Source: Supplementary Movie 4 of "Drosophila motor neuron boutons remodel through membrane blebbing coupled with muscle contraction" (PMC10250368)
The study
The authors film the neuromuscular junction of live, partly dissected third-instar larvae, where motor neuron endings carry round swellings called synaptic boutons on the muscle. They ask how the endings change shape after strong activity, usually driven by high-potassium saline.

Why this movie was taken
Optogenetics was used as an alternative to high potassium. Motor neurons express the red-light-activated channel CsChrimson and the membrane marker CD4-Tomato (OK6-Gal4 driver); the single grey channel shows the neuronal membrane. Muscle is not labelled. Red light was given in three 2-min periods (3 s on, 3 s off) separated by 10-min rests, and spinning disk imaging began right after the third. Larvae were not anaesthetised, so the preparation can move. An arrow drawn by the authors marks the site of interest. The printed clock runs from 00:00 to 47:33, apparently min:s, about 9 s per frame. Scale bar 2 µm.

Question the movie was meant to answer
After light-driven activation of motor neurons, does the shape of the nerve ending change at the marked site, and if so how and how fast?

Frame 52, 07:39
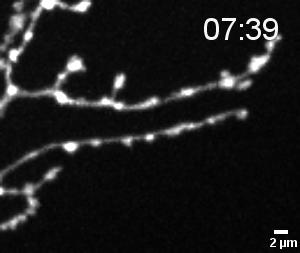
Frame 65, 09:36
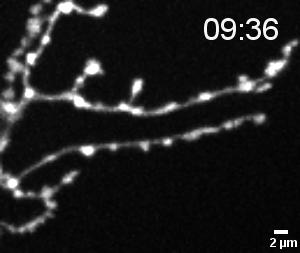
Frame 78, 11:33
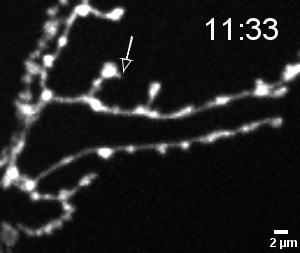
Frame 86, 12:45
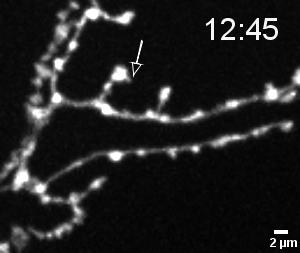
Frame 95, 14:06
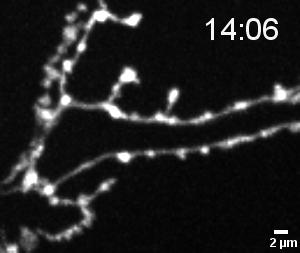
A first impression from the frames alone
Outgrowth extends in two separated bouts, the second starting about half an hour after the last light period. The notes measure about 0.35 µm of lengthening by roughly 15 min, a slight loss near 20 min, and a notched head kept from 26:06. A second gain of about 0.55 µm follows between about 31 and 43 min, then a stop. The opposite edge of the bouton does not move out. If the light triggered this, the site held a poised, headed stub for many minutes before extending again with no new stimulus. That would suggest separate permissive and executing steps, for example initiation followed by a delayed supply of membrane, cytoskeletal release or pressure. One continuous swelling predicts no such pause. The first bout is near the resolution limit, and the movie has no pre-light or no-light comparison, so the link to light is inference.

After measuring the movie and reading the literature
Nerve-ending bud grows, stalls, then grows again
In one fly larva, a small bud on a motor nerve ending lengthened a little, made no net gain for about 15 minutes and then clearly grew again, but the tissue was deforming at the same time and nothing here shows that light caused the stages.

What could not be tested comes first. This is one bud in one larva. There are no frames before light, no live unlit larva for this genotype, no 3D data and no actin, myosin or muscle marker, so cause and mechanism stay open.

What is seen is solid enough. With the bouton registered frame by frame, the tip gains about 0.37 µm between 4 and 16 min, shows no net gain until 31 min (2.18 to 2.22 µm), then gains about 0.6 µm by 44 min and stops. A single steady rise fits much worse. As a control I measured 65 edge steps on the neighbouring stub head; the largest outward step was 0.09 µm and the largest inward step 0.18 µm. Both gains exceed this. The dip near 20 min does not, and the stub swings downward at that moment, so I do not count it as a withdrawal.

The tissue moves. The branch carrying the bouton lengthens from 4.4 to 7.0 µm in two steps and turns. In the early bout the bouton moves away from its neighbour, and scaling by that distance cuts the gain from about 17% to 11%. The late bout holds up: the tip comes about 0.5 µm closer to the neighbour beyond what the bouton itself moves.

The "poised stub" is doubtful. During the stall signal beyond a fixed line about doubled, and total length along the axis rose slowly. Something changed without net tip extension; stretch or tilt may contribute.

Repetition is poor. The unstimulated bud in Movie 5 rises quickly and then slowly, and a retest does not support a pause and restart. By eye one of five opened movies, Movie 7, has successive growth, and the paper plots that type of event: the Fig. 2e kymograph shows a step, a plateau and a second growth within a few minutes under high potassium. Staged growth is therefore already shown, and only the longer stall is left.

For this movie, Supplementary Fig. 3b appears to show the same bouton. If its last panel is the last frame, its clock starts at movie time 18:09, which would skip the early gain and give a formation time near 29 min. This is inference. PMC6709223 describes filopodium-then-bouton growth under high potassium.

The observation of two gains stands, with a secure late one and a smaller early one partly shared with stretch. Whether permissive and executing steps exist cannot be told.

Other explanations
1. Only the late growth is real; the early gain, dip and recovery come from stretch, swing or tilt (about 25%). For: branch B-J goes from 4.4 to 7.0 µm in two steps (4-19 and 28-34 min) and its direction turns 15-20 degrees; the dip is within control range and coincides with a swing. Against: the first gain exceeds 65 control steps; rates correlate weakly before 31 min (B-N r=0.32, B-J r=-0.06).

2. Light sets a poised state that executes later (about 7%). For: restart with no new light. Against or untested: no live unlit comparison; the stall was not static (signal rose, shape changed); no marker for either step. In fixed tissue, light plus retinal does raise ghost bouton number, which supports light-induced boutons in general but says nothing about stages.

3. Focus, bleaching, threshold or splice artefact (about 3%). Against: five grey levels agree; edge blur is steady; most landmarks dim, not brighten; paper's videos are analysed as projections. Sharpness does fall late, which would not by itself move the tip out in one direction only.

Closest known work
PMC10250368 (source, opened): nearest. Fig. 2e plots step, plateau, second growth in a high-K+ bouton; text describes sequential formation with and without retraction and boutons at rest. Different: there the stages are about a minute apart and make successive beads; here they are about 15 min apart on one stub after light.

PMC6709223 (opened, passages): under 90 mM KCl a filopodium grows (1-5 min), then a bouton forms (7-10 min). Same: two-stage outgrowth. Different: minutes, high K+, no stall or restart in the passages read.

PMC2724735 and PMC4632591 (abstracts only): bouton shedding; bleb retraction. Piccioli and Littleton 2014 and Ataman et al. 2008 not found by search, so untested.

Left as new: only the longer stall and late restart, in one bud.

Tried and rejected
My earlier claim that Movie 5 (unstimulated) shows rise, stall and restart: retested at three grey levels and withdrawn. My earlier claim of three separate bouts with a true withdrawal: the dip is within the control range and partly a swing, so withdrawn. Single-threshold dependence, bleaching, splices, and uniform stretch as cause of the late gain were tested and rejected. A wrong first bouton seed was replaced. The first Movie 5 trace saturated at the window edge and was redone. The K-Kt twig was too noisy, and itself lengthens about 20%, so it is not a clean control.

